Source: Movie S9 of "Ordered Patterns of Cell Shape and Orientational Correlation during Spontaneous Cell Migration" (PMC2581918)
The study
The authors film single Dictyostelium discoideum cells moving without chemoattractant, in a vegetative (growing) or a starved state. They measure the distance from the cell's centroid to its edge in every direction over time, and ask how shape changes relate to cell movement and to the enzymes PI3K and PTEN.

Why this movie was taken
It is part of the set testing the role of PI3K. It shows a wild-type (AX-2) vegetative cell treated with the PI3K inhibitor LY294002 (100 µM, added 30 min before recording). An agarose sheet was laid over PI3K-inhibited cells to keep them from detaching. Phase contrast, 20x objective, single panel, greyscale; no fluorescent marker is described for this movie. The paper states one image per second for 500–600 s at about 22 °C; the file has 600 frames but only about 300 distinct ones, so the real time per frame is unsure. No clock or scale bar is visible in the frames supplied.

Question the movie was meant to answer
How do the outline and position of a vegetative cell change over time when PI3K is inhibited?

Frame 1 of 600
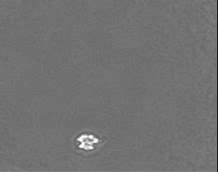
A single growing Dictyostelium amoeba sits alone on its substrate, already 30 minutes into PI3K inhibition, so this frame is not a pre-drug baseline. Such a cell normally crawls without any chemoattractant: branched actin polymerisation pushes out pseudopods, adhesion gives them grip, and cortical myosin II pulls in the flanks and rear. In other work, PI3K makes PIP3 in patches of membrane where Ras is active, favouring actin-rich protrusions and macropinocytic cups, while PTEN removes PIP3 elsewhere. LY294002 should starve that loop of PIP3, although it can also hit related kinases such as TORC2. The movie therefore asks how much protrusion and travel the actin cortex can still generate.

At present the cell is compact and roughly oval, with no broad, dominant pseudopod. It does keep some local asymmetry: a thin, faint process extends from one end, and the opposite end is indented beside a small, dim lobe. The process could be a filopodium, a narrow pseudopod or a retraction fibre, and a still image cannot say which end leads. The strongly bright, uneven interior probably means the body remains fairly thick despite the agarose overlay, though phase contrast at this resolution hides the organelles.

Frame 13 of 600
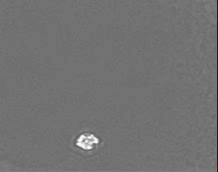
The PI3K-inhibited cell is remodelling its edge in place: small protrusions come and go around the perimeter, but the body barely moves. The thin process shortens and is essentially gone about two-thirds of the way through the interval. Over the same stretch, the notch and dim lobe at the opposite end fill in, while a new notch opens on the process-bearing side and a thin, dim cap appears on one flank. By the end, a faint bulge lies outside the new notch.

Actin assembly and cortical contraction therefore probably still work locally, but no site has yet grown into a pseudopod that could pull the cell along. Retraction without any shift of the body toward the process argues against it being an effective leading edge, though a filopodium or a retraction fibre still fits. The dim cap could be a thin pseudopod, a small bleb or the rim of a cup; phase contrast cannot separate these. So few seconds cannot show whether the drug caused this lack of travel.

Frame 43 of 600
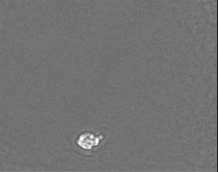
The PI3K-inhibited cell now concentrates its edge activity on one side, where it builds a blunt lobe and then a much smaller outgrowth on top of it. Beside the earlier notch, the cell edge first rounds into a knob that stands out most around the middle of the interval. The knob then broadens back into the body as the notch becomes shallower, and a small bead on a narrow neck emerges from its corner and enlarges. The faint bulge seen earlier never developed and may have been phase halo.

Local actin assembly probably drives the lobe, so some protrusion persists under the drug. The bead could be a narrow pseudopod tip or a small bleb, in which cortical pressure pushes membrane off the cortex. Its growth over many frames fits actin-driven extension better, since blebs usually inflate within about a second.

The opposite end becomes blunter and draws in slightly, but the body barely advances, so the protrusion has produced little net travel.

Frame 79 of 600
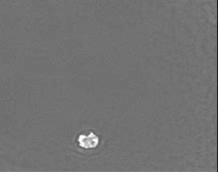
The PI3K-inhibited cell fills its older notch, abandons its latest outgrowth and draws back into a compact shape without having moved. Early on, the notch below the beaded process vanishes within about four frames and a straight edge replaces it, probably because cytoplasm enters the gap or its lips meet. The beaded process lengthens slightly at first, then thins to a pointed spike and is withdrawn by about five-sixths of the way through the interval. Actin disassembly and cortical tension probably pull it in. Its slow growth and tapering withdrawal fit a thin actin-based projection better than a bleb, and the body never follows it, so it probably gained too little grip or support to become a leading edge.

As the spike shrinks, a second, blunt peak rises nearby on the adjacent flank, beside a deepening new notch. A dim zone within this notch, bounded by a dark rim, could be a thin sheet or cup, or simply phase halo. The body also becomes brighter with a darker surrounding ring, so the cell may be rounding and thickening, though a focus shift would look similar. Protrusion sites thus still turn over, but none persists.

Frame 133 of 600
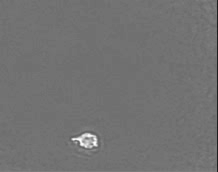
The PI3K-inhibited cell fills in its notch, then commits its protrusion to one narrow arm at one end. For about the first half of the interval, two blunt peaks flank the persistent notch. The gap then closes within roughly ten frames and a smooth dome replaces it. Cytoplasm may have flowed into the thin sheet suspected earlier, or the two lips may have met like a closing cup. No engulfed vesicle can be identified, and in other work PI3K inhibition impairs macropinocytosis, so I favour filling.

As the dome smooths, the nearby end sharpens into a spike, which lengthens into the longest process so far, with a blunt tip and a small, faint side projection beneath it. Extension over many frames again suggests actin assembly, probably confined to a small patch of cortex. The opposite end becomes angular, but the main body stays nearly in place, so the new asymmetry has not yet become travel.

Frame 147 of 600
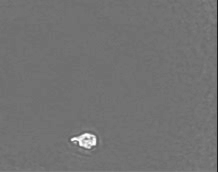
The PI3K-inhibited cell stops lengthening its arm and thickens it instead, while the opposite end draws in. The tip barely advances, but the arm's neck broadens gradually and the arm bends into a shallow hook, so cytoplasm and actin are probably still entering it. Unlike the earlier spike, it has not thinned or withdrawn, making it a better candidate for a stabilised pseudopod.

At the far end, the pointed corner is pulled in early, leaving a flatter edge that shifts slightly toward the arm. Cortical myosin II probably drives this, although falling local adhesion could let the corner recoil. Arm at one end and retraction at the other hint at front-rear polarity, but the shift is only a few per cent of cell length, so this is not yet clear crawling.

The faint projection beneath the arm persists within its curve. It could be a second small protrusion, part of a thin sheet or cup, or a phase halo between two edges.

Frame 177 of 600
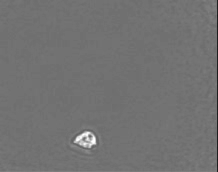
The PI3K-inhibited cell reabsorbs its arm into a broad wedge instead of using it to crawl, while a dark pocket forms inside the body. The arm holds for roughly the first two-fifths of the interval, then tapers and shortens. In the last ten to fifteen frames, the gap beneath it fills until arm and body share one smooth edge. My earlier view of the arm as a pseudopod becoming stabilised now looks too strong.

The tip does draw back, probably through actin disassembly and cortical tension, but the filling gap suggests that cytoplasm or a thin sheet also spreads between arm and body. The newly filled region is dimmer than the upper body, which fits thinner material. A cup closing there is possible, but no engulfed vesicle can be traced from it.

The upper flank meanwhile bulges into a dome. From about a third of the way through, a dark spot becomes distinct beneath this dome and persists behind a bright outer rim. It appears before the gap beneath the arm closes, so it did not come from that closure; it could be a vacuole or an internal fold. The opposite end stays almost in place, with a small corner beside a notch, so the polarity hinted at earlier has not become travel.

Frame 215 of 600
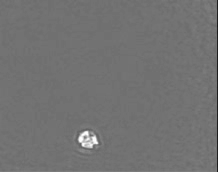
The PI3K-inhibited cell finishes pulling in its old arm, passes through a compact shape, and shifts its protrusion to the opposite end, reversing the weak polarity suggested earlier. The wedge tip is withdrawn mostly in the first half of the interval, leaving a rounded end, probably through actin disassembly and cortical contraction. The small corner beside the notch then sharpens into a short spike, after most of that withdrawal. Cytoplasm pushed out of the wedge may help, but such a narrow point fits local actin assembly better than general swelling. The cell's outline shifts only slightly toward the spike, mostly because the old tip is lost, so this is not yet crawling.

The dark pocket beneath the upper flank persists throughout. From mid-interval it lengthens and its outer rim dims, so that by the end the flank beside the spike looks broken. A step-like notch also forms late below the rounded end. The pocket could be a vacuole nearing the surface or a fold or cup opening outward; without a membrane or vacuole marker, I cannot choose between them.

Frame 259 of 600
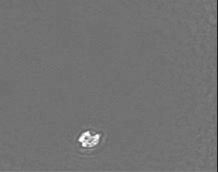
The PI3K-inhibited cell gives up its newest spike and moves its protrusion along the same end, to the flank beside the pocket. The gap next to the spike fills over roughly the first third of the interval, and by two-thirds that corner is smoothly rounded. As with the earlier arm, cytoplasm or a thin sheet probably spreads into the gap. A peak then rises between this rounded corner and the pocket, and sharpens into a short horn late on, probably through local actin assembly.

The pocket's outer wall stays faint and dims further late on, while the hollow deepens into a notch between two peaks, with a faint dome still spanning it. A discharging vacuole should collapse, so a fold or cup that opens and stays open fits better, though halo could exaggerate the dome.

At the opposite end, the rounded edge becomes a corner above its step-like notch. The cell is thus drawn out slightly at both ends and its body stays in place: protrusion keeps switching site without producing travel.

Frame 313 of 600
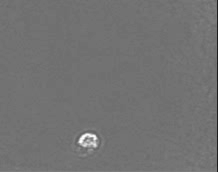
The PI3K-inhibited cell closes both of its notches and turns its protrusive activity to the underside flank. The horn lengthens briefly, then is blunted by mid-interval. The deep gap beside it then fills within about ten frames, and the cell edge settles near where the faint dome had spanned it. That supports a thin sheet into which cytoplasm flows, although a cup closing there remains possible; no vesicle can be identified.

At the opposite end, the corner sharpens into a beak while its notch deepens, and this notch too is lost in the last ten frames. The lower edge flattens as a dim lobe grows out beneath it, with fainter patches beyond. Their late appearance suggests a thin actin-driven sheet or several small protrusions, but blebs or halo could contribute.

The thick body is now a smooth half-dome, probably shaped by cortical tension on the side away from the new lobe. As the lobe grows, this far side draws in and the body shifts about a tenth of its length toward the lobe's side. That is a fresh front-rear asymmetry and the first hint of the body following a protrusion, but about half of the shift only undoes an earlier drift the other way, so net travel remains small.

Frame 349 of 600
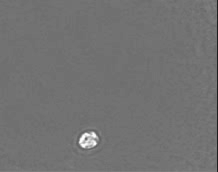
The PI3K-inhibited cell withdraws its underside protrusion and rounds into a compact oval, so the fresh front suggested last time did not last. The corner beside the lobe is absorbed over the first third to half of the interval, as the flat lower edge bulges into a curve. The lobe meanwhile narrows to a short, faint stalk, which shrinks and is gone by the end. Actin disassembly and cortical tension probably pull it in, and the larger bright body fits cytoplasm returning from thinner regions. Gradual loss through a stalk fits a retracting sheet or process better than halo alone.

A shallow dent opens on the opposite flank, then mostly smooths out, while a dim cleft on the adjacent side persists. A small dark spot becomes distinct inside the body from about one-third through; it could be a vacuole, but without a marker it could equally be uneven cytoplasm. The cell again ends almost where it began.

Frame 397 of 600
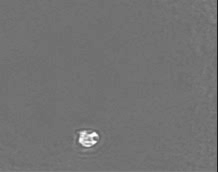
The PI3K-inhibited cell breaks its compact oval and starts a new protrusion, at the same end that carried its longest arm. It stays nearly round for about the first half of the interval, with only a small point low on that end that never develops. The upper corner of the end then sharpens, and in the last ten to fifteen frames it pushes out a short, dim spike, probably through local actin assembly. The adjoining upper edge flattens and dips beneath a faint rim, as expected of another thin sheet or shallow cup.

At the opposite end, the persistent cleft becomes a rounded dark pocket. A thin rim spans its outer side within about the first quarter of the interval and is still there at the end, while the hollow behind it widens. It could be a closing cup or a contractile vacuole near the surface; I see neither uptake nor discharge. The earlier dark spot loses definition, so it is weak evidence for a vacuole.

The underside draws in slightly, but the body hardly moves: the cell can restart protrusion after rounding, still without travel.

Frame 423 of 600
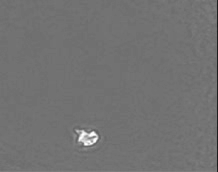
The PI3K-inhibited cell builds its new spike into a longer, sharper arm, making this end the main site of protrusion for now. The arm extends gradually over the whole interval and brightens near its base, so actin assembly probably continues in a small patch of cortex while some cytoplasm enters. The dip beside it deepens into a V-shaped notch still spanned by a faint dome, again fitting a thin sheet or cup. In the second half, another notch opens low on the same end, with a small dim lobe in it that could be a thin protrusion or halo.

At the opposite end, the dark pocket narrows to a slit within about ten frames, then persists behind a brighter outer rim. A discharging contractile vacuole should vanish, so a pinched fold or closing cup fits better, though no separate vesicle appears. The underside draws in slightly, but the body still does not follow the arm.

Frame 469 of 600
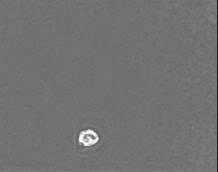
The PI3K-inhibited cell withdraws its arm and rounds up again, ending this protrusion cycle without travelling. For about the first half of the interval, the pointed tip blunts into a small bead on a neck. The bead then shrinks and is absorbed, gone by about five-sixths of the way through. Actin disassembly and cortical tension probably pull it in, as with the earlier arm.

The V-shaped notch beside the arm first rounds, then fills within about eight frames, before the arm is fully lost. The cell edge settles near the faint dome that had spanned it, again fitting cytoplasm entering a thin sheet or a cup closing.

The slit at the opposite end meanwhile becomes a broader, curved dark band inside a continuous bright rim. It could be an internalised fold or vacuole, or phase contrast from a thicker, rounded body; I cannot trace it to the closed notch. The low notch and its dim lobe persist, so rounding is incomplete.

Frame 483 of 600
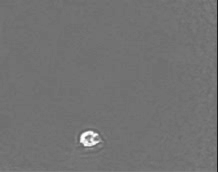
The PI3K-inhibited cell breaks its rounded shape almost at once and restarts protrusion at the end that held the slit. That end sharpens by mid-interval, then draws out low down into a short, faint point, probably through local actin assembly. The flank beneath it flattens, with a dim band outside it that could be a thin sheet or phase halo.

The curved dark band meanwhile separates into a central pocket and an end pocket. In the last five or so frames, the bright rim around the end pocket thins and dims, and a nick opens in the edge above it. This weakens my idea of a fully internalised vacuole there: a fold or cup bounded by a thin wall fits better. A discharging contractile vacuole remains possible, but the pocket has not collapsed.

At the opposite end, the dim lobe in the low notch disappears, leaving a step, and the edge draws in slightly. The cell leans toward its new point by only a few per cent of its length, too little to call crawling.

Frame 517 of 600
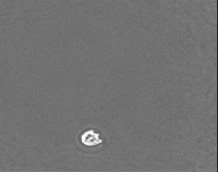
The PI3K-inhibited cell opens its end pocket into a bare-edged notch and splits its protrusion among several small peaks. The pocket's thin outer wall is lost within about six frames, yet the hollow stays. A discharging vacuole should collapse and let the edge smooth over, so an open fold or cup that failed to seal fits better, though a very thin wall could escape phase contrast.

The low point first lengthens into a faint thread, then shortens from mid-interval into a blunt, brighter arm, probably as its actin disassembles and cytoplasm fills the base. Above it, the notch's upper lip sharpens into a spike, and a second notch late on isolates another peak on the upper flank.

At the opposite end, the step swells into a short corner, then rounds off by about two-thirds through, probably under cortical tension. That edge draws in slightly, but the new tips do not advance together, so competing protrusions still produce no clear travel.

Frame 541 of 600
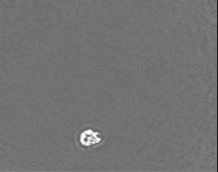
The PI3K-inhibited cell partly merges its competing peaks and draws back from the side that carried them, so this cluster of protrusions again fails to become a front. The upper-flank notch becomes shallower mainly in the first third of the interval, and its sharp peak rounds into a dome. Cytoplasm probably fills the gap while cortical tension blunts the point.

The end notch stays open between two arms. Its upper spike sharpens slightly, probably through local actin assembly, while the lower arm shortens and thickens. A faint arc spans the mouth, so a thin sheet or cup remains possible, but I see no closure.

As the arm shortens, the flank beneath it straightens and the opposite end eases outward, probably taking up displaced cytoplasm. The shift is gradual but only about 5% of cell length, and it runs away from the arms, so they are not pulling the body. A rounder dark spot emerges inside late on; it could be a vacuole or just uneven thickness.

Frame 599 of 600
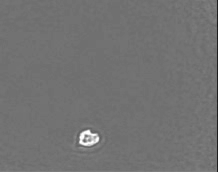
The PI3K-inhibited cell closes its end notch and rounds up that end, finishing the movie about a sixth of its length from where it began. The gap between the two arms shuts within about ten frames, early on, and a continuous bright rim settles near the faint arc that had spanned its mouth. A patch inside that rim stays dim, so the lips may have met over a cup or fold, or cytoplasm may have entered a thin sheet; no separate vesicle can be traced.

The straight lower flank then bulges outward within the next ten frames, probably as cortical tension and returning cytoplasm round the cell. At the opposite end, a low corner sharpens from mid-interval, while the upper-flank notch deepens late beside a renewed peak, probably through local actin assembly.

The outline shifts only a few per cent of its length. Protrusion thus persists under the drug but never organises into a lasting front. Lack of travel alone cannot be blamed on LY294002: of three untreated vegetative cells filmed for the same study, one moved more than a body length, but another ended only about a tenth of its length from its start. None of those is described as lying under agarose, so the overlay cannot be separated from the drug either.

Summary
A growing Dictyostelium amoeba crawls when actin assembly pushes out a pseudopod, adhesion holds it, and myosin II contraction brings up the rear. In other work, PI3K-made PIP3 organises macropinocytic cups, and PI3K1 and PI3K2 make most of the PIP3 in growing cells (PMC6304742). With PI3K inhibited, this cell kept remodelling its edge, but no protrusion became a lasting front. It began as a notched oval with a thin process (frame 1), and by frame 133 had extended its longest arm, which it reabsorbed by about 195 as it became compact. Protrusion moved to the opposite end (195–259), then to a dim underside lobe (313), which was withdrawn by 349. A second arm grew at the first arm's end by 423 and was lost by 469. Several peaks competed around 517 at the other end, and the cell was compact but notched again at 599. Local actin assembly and cortical tension probably drove these cycles, although neither was labelled. Times are frame numbers because the real interval is uncertain; the movie probably covers 5–10 minutes.

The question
The movie answers the descriptive question clearly for this one cell, but says only in part what PI3K inhibition does. The outline alternates between compact shapes (193, 349, 469), narrow arms (133, 423) and several peaks (517). Arms rise mainly at the two ends of one long axis, whose direction stays within about 20 degrees for most of the movie, while deep notches recur on one flank. The position changes little: the body ends about a sixth of its length from its start and is never more than about a quarter away. It drifts about a sixth of a length by 290, loses most of that while the underside lobe is out, then drifts the same way again by about 440.

Three untreated vegetative cells from the same study end about 0.1, 0.3 and more than 1.2 body lengths from their starts. Little travel is therefore not specific to the drug. The untreated cell that travels least differs in shape: it elongates more strongly and swings its long axis through a large angle, whereas this cell makes brief, small protrusions. That contrast fits weaker large-scale coordination without PIP3. However, it rests on single cells, and the agarose used here could also restrict shape. In other work, modest load under agarose alone shifts Dictyostelium toward blebbing (PMC7007555).

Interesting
Notches fill abruptly. One closes within about four frames (43–79); others close within about ten, with the edge settling near a faint dome that had spanned the gap (259–313, 423–469, 541–599). Cytoplasm may enter a thin sheet, or a cup may close despite the drug. I am fairly sure of the filling, unsure of its mechanism. Confocal imaging of an actin reporter with fluorescent dextran would separate them.

The cell returns to a compact shape near 193, 349 and 469, and more weakly near 568. This could reflect an excitable actin cortex with a recovery phase that runs without normal PIP3. The gaps are unequal, roughly 100 to 155 frames, and the outline shows no clear periodicity, so I would not call it a rhythm. Long outline recordings of many cells with Ras and actin reporters, with and without drug, would test it.

Twice, a dark pocket beneath a thin wall loses that wall and stays open as a notch: on the upper flank (first seen about 155, open by 259) and at one end (about 358, open by 489). Contractile vacuoles last about 100 seconds in cells placed in water (PMC7262877), so the pockets' lifetimes do not exclude them. A hollow that fails to collapse fits an open fold or failed cup better than vacuole discharge, with moderate confidence. A contractile-vacuole marker such as dajumin-GFP plus a membrane dye would decide.

